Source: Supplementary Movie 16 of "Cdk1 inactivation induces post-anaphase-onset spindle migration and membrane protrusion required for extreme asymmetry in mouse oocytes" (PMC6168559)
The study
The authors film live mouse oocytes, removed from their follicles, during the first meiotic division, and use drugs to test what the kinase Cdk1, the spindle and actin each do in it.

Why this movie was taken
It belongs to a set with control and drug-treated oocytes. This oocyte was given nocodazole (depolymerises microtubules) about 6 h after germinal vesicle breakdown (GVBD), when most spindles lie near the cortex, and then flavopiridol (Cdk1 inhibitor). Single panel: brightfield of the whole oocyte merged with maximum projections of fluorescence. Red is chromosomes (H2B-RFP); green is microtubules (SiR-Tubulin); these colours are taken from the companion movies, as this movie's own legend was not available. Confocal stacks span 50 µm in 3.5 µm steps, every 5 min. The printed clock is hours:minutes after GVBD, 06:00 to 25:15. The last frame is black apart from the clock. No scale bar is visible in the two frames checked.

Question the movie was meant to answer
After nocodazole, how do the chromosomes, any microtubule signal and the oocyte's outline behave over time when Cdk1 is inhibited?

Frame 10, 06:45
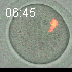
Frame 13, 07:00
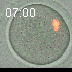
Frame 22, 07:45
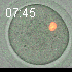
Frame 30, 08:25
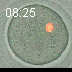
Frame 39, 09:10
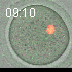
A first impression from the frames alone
The cortex flattens as the chromosomes cluster, then stays flat for about 18 h after the chromatin leaves. Seen: the oocyte is round at 06:00. Between 06:35 and 06:45, as the bivalents collapse into one mass close to the cortex, that stretch of cortex flattens and gains a blunt corner. The same shape is present at 25:10, although the chromatin moves well away after 07:20. Known: chromatin near the cortex can polarise actomyosin in mouse oocytes, and companion oocytes that keep a spindle protrude soon after flavopiridol. Inference: one fall in Cdk1 activity may trigger both chromosome clustering and a cortical response that starts but never becomes a protrusion. The cortex would then keep this shape without chromatin nearby, as a kind of cortical memory. This would separate a chromatin-dependent start of cortical change from spindle-dependent protrusion. A passive shape change on drug addition, or contact with the zona, could look the same.

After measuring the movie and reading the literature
Egg cell flattens slightly beside chromosomes, stays flat
In one mouse egg cell given drugs against its spindle and against Cdk1, the edge facing the chromosomes became slightly flatter within about 40 minutes, mostly before the chromosomes clumped, and stayed so for about 18 hours after they left, but it is not known whether the chromosomes caused it.

What is missing comes first. Only one oocyte with this treatment is shown, with no actin or myosin label, no record before 06:00, and no case with flavopiridol while the chromatin is far from the cortex by design. Cause cannot be tested here.

In this oocyte (1 of 1) the upper right edge facing the chromosomes is flatter than a circle, and the flattest sector lies within 30 degrees of the chromatin in 213 of 230 frames. Those frames are one cell. The tracing gives zero on synthetic round discs and under-reads known dents to about 60 percent.

The start differs from the first reader's account. At 06:05 the edge is already 0.6 px inside the circle. With the general oval shape removed and text masked identically throughout, the local flat part grows from 0.14 px at 06:05-06:10 to 0.33 at 06:15-06:20 and 0.40 at 06:35-06:40, with its best single step at 06:20. The chromosomes draw together mainly after that, reaching their tightest near 07:40. So the flattening leads, rather than accompanies, most of the clustering.

Persistence holds up. From 06:45 to 25:10 the local part stays at 0.39-0.49 px while the chromatin edge goes from about 6 to 14-17 px away. The slow late deepening that I first took as evidence against persistence belongs to a separate oval change.

Whether chromatin places the flat side is open. With nocodazole alone (Movie 14), the flattest sector is near chromatin in 0 of 97 frames; a lasting facet forms almost opposite, and the chromatin side bulges. That oocyte had active Cdk1, so it shows that facets need no nearby chromatin, not what happens after Cdk1 loss. In Movie 18 (flavopiridol, collapsing spindle) the outline becomes irregular and partly recovers, with the flattest sector near chromatin in 1 of 27 frames. An untreated oocyte (Movie 4) is as non-circular overall, but as a smooth oval. Movies 13 and 15 protrude with a spindle. None of the five repeats the finding.

The paper shows this oocyte in Fig. 3e and reports only absence of protrusion in 21 of 21; Supplementary Figs 3 and 8 do not cover this treatment. The nearest known result is a chromosome-induced cortical cap that still protrudes after nocodazole in mouse eggs (PMC3179692); starfish oocytes flatten locally when Cdk1 falls (PMC5636809).

My view (inference): a real but slight, early and lasting shape change in one cell. Its position beside chromatin may be chance; memory of chromatin is possible but untested.

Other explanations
1. Chromatin-triggered actomyosin change on Cdk1 loss, then kept: about 20 percent. For: direction, timing, stable local part; nocodazole-treated mouse eggs keep a Cdc42-GTP cap over chromosome clusters (PMC3690527). Against: flat before clustering; in Movie 14 the cortex over closer chromatin bulges instead, though Cdk1 was not inhibited there; Movie 18 (flavopiridol, collapsing spindle) has its flattest sector within 30 deg of chromatin in 1 of 27 frames, but there the chromatin is about 18-19 px (centre) from the cortex. No actin or myosin was imaged.
2. General contraction on Cdk1 loss, not placed by chromatin: about 20 percent. For: Movie 18 goes from rms 0.12 to about 0.6 px at 01:40-02:00, then 0.38; starfish oocytes flatten when Cdk1 falls (PMC5636809). Against: in Movie 18 it partly recovers; here it lasts.
3. Zona contact or other fixed constraint, including an already oval cell: about 5 percent. Against contact: the cortex-to-dark-zona-line separation beside the flat side stays 6.25-6.75 px. The zona cannot be traced all round.
4. Text, focus or drift artefact: disfavoured as sole cause. The title caused a false step at frame 10 in my first fit; the facet survives a constant mask. A focus change in the first frames cannot be fully excluded.

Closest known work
Nearest: PMC3179692 (opened, passages): mouse meiosis II eggs; chromosomes or DNA beads induce an actomyosin cap, and cap protrusion survives nocodazole. Same: chromatin acts on cortex without a spindle. Differs: protrusion, egg activation.
PMC6168559 (source, opened): same oocyte; outline change not described.
PMC3690527 (opened, passages): nocodazole chromosome clusters keep a Ran-dependent Cdc42-GTP cap. Differs: no Cdk1 inhibitor or lasting shape in the passages read.
PMC5636809 (opened, passages): starfish; Cdk1 inhibition recruits active RhoA, and cortical flattening travels as a band. Differs: species, transient.
PMC8448345 (opened, passages): mouse meiosis II; a protrusion collapses as chromatin moves away. Differs: spindle present.
PMC9993042 (abstract only): an established polar actin cortex resists Plk1 inhibitors.
Left as new: only a slight flat side that outlasts chromatin departure by about 18 h, in one oocyte.

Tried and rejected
- First fit with a mask that changed with the title: false step at frame 10.
- My first claim that steady late deepening argues against a kept shape: rejected, since with the oval removed the local part is constant.
- A check still used a wider mask in frames 2-9; its onset values were replaced by a check.
- Frame 1 trace, and sectors near 90 deg after frame 180 (image border): not used.
- Extremes at mask edges (258-270, 180-183, 288 deg) in checks not relied on; this weakens Movie 4 as a facet control.
- First chromatin detector failed in much of Movie 18; a second found it in every frame of the four movies measured, but was not checked by eye.

